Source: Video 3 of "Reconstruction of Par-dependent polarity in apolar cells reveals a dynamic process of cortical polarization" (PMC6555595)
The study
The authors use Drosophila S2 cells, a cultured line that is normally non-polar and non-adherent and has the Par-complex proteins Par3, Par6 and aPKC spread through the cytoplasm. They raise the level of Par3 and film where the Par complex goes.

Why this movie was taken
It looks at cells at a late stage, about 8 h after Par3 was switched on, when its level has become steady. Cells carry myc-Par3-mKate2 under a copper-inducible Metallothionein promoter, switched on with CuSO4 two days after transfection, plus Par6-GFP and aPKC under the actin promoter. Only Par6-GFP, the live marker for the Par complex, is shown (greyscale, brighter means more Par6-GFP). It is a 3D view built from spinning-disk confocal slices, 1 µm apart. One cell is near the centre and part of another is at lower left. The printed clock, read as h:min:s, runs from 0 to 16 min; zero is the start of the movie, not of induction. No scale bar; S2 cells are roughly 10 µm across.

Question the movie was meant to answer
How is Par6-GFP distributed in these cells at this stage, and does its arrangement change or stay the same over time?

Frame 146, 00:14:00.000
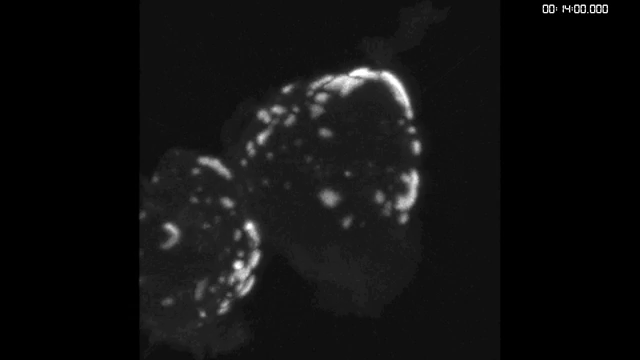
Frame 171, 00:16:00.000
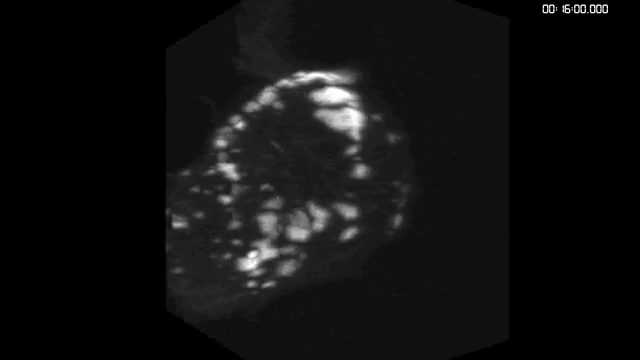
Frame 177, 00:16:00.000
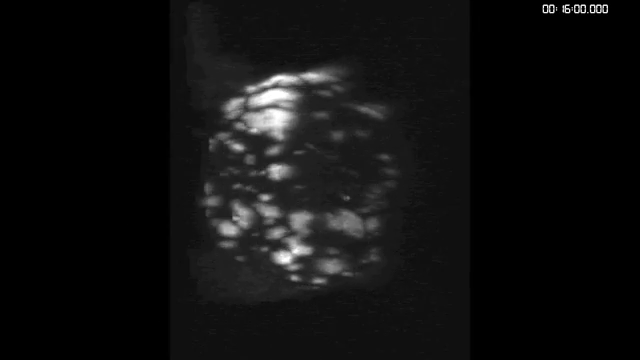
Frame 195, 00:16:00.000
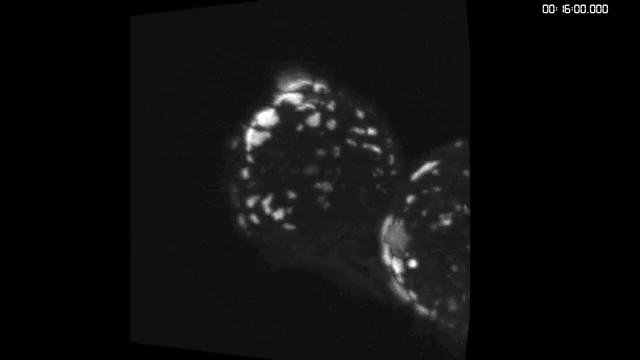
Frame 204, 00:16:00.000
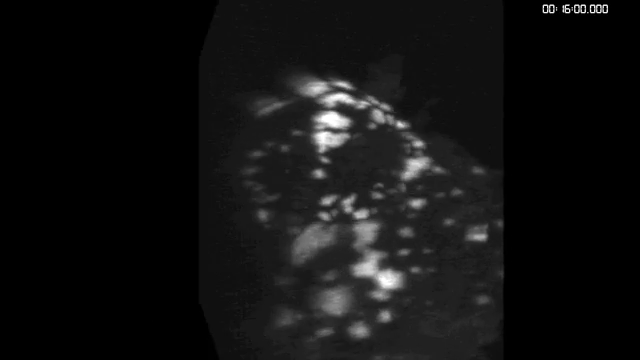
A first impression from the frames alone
Several Par6-GFP sheets seem to break up together within about a minute as the cell rounds after being stretched. Seen: at 14-15 min the cell is stretched and angular, with an almost continuous thin arc over the top and a single wedge at the corner. At 16 min both regions show oblique dark clefts between tile-like pieces, and the flank reads as a row of short pieces. Rotation at 16 min shows two broad sheets that keep one dark cleft. Inference: stretching or its release may fracture cohesive Par domains along weak lines, which would suit a segmented or gel-like material better than a simple fluid that would re-seal. Edge-on overlap at 15 min could hide pre-existing clefts, so a true split is not proven.

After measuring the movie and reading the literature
Polarity patches shift; one may have split
One bright patch of polarity protein may have divided in two between 15 and 16 minutes, but the other apparent cracks were there earlier or depend on viewing angle, and no link to the cell being stretched or rounding up could be shown.

The test that would settle this, a side view of the 14 and 15 min volumes, cannot be made from this file. Shape change could not be measured properly either: body segmentation failed.

Par3-overexpressing S2 cells carry the Par complex as bright cortical islands. The first reader saw several islands crack together between 15 and 16 min as a stretched cell rounded, and suggested gel-like fracture. There is one volume per minute, and the closing rotation re-renders only 16 min.

What survives is one candidate split, in one cell. The shoulder wedge is one piece of 511 px at 15 min and two totalling 515 px at 16 min. Its dip deepens from a minimum of 215 to 124, and the gap persists on rotation. The gap is seen; that it is new is inferred, at about 60%, because 15 min has one view.

The rest is weaker. The top arc was already tiled at 12-14 min. In the single 16 min volume its clefts fade or deepen with small turns of the view. Cleft density fell at 15-16 min, an unremarkable step, ninth of sixteen. The arc/wedge gap deepened over 13-16 min (217, 151, 122, 72).

The mechanical cause is untested. Island-hull circularity stayed at 0.93, though the axis ratio did fall from 1.20 to 1.05. Cleft density did not track circularity (Spearman 0.11, p 0.68), a low-powered test. A similar corner at 6 min left one main wedge at 7 min; raising the gain on the 16 min image shows a comparable gap would have remained visible at 7-9 min, if not surely at 6. Against this, a small tail did separate by 9 min, so delayed shedding after stretch is not excluded. A strip that already showed a line at 3-4 min came apart by 5 min without a sharp corner.

Best explanation: ordinary island motion and fission seen through a fixed, coarse-z view (about 88%). The paper reports fusion and fission at steady state, shows dissociation in Fig 5E, and prints only 0-3 min of this movie in Fig 7B. Figures 3, 6, 8-10 and 13 do not show this step. Nearest elsewhere, neuroblast Par caps break into patches during cortical extension (PMC6524966), and Par3/Par6 droplets can gel in vitro (PMC7211019). Three other movies, viewed as contact sheets, gave no test. Faster, finer-z imaging with a membrane marker is needed.

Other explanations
1. Stretch or its release fractures gel-like islands: about 7%. For: one angular corner at 15 min, two pieces at 16; axis ratio falls. Partial counterexample: the wedge was drawn into a similar corner at 6 min and was still one main piece at 7 min, with no dip between 0 and 60 deg. Saturation should not hide a like gap at 7-9 min: brightening the 16 min image to a saturated fraction of 0.58 still left two pieces, versus 0.36-0.47 at 7-9 min; at 0.64 the pieces merged, so 6 min itself (0.60) is marginal. Against my counterexample: a small lower tail did become separated, dip at 16 deg with minimum 157 at 8 min and 109 at 9 min, so delayed shedding after a stretch is not excluded. Also, a shoulder strip joined at 3-4 min (513 and 527 px above 170) was two pieces at 5 min (291 and 118), without a sharp corner, though a line was already visible at 3-4 min. Cleft density versus hull circularity: Spearman 0.11, p 0.68; changes 0.21, p 0.44; n = 17 and 16, low power, poor shape proxy.

2. Pure overlap: likeliest for the top arc, about 35% for the wedge. For: separate islands merge visually on rotation at 0 min. Against: the 15 min wedge is partly face-on and shows no inner line; area conserved.

3. Splice, clipping or display artefact: under 5%; gap is seen in many views.

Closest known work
Nearest: PMC6555595 (source, opened): same cells, same island fission and fusion; it does not relate splitting to cell shape.
PMC6524966 (opened by passage): neuroblast aPKC cap breaks into patches in anaphase as the apical cortex extends, over 3.9 min. Same: a Par domain splitting alongside cortical extension. Differs: mitotic neuroblasts, flow over minutes.
PMC7211019 (opened by passage): Par3/Par6 condensates fuse; in vitro droplets become gel-like and rarely fuse after 20 min; suggests S2 islands reflect Par3 overaccumulation. Differs: no stretch or fracture.
PMC8641948, PMC8174105: search abstracts only.
Left as new: only the untested idea that cell stretch triggers a split.

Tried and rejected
Body segmentation merged neighbour and lamellae and failed. The hull-based shape proxy is biased by which islands lie at the edge, and its two readouts disagree. The dark-line detector finds the visible 16 min clefts but cannot tell fission from overlap or from gaps between stacked islands. Phase correlation gives only rough shifts. Saturation as an excuse for the 6-9 min counterexample was tested by brightening the 16 min image and rejected for 7-9 min, not fully for 6 min.

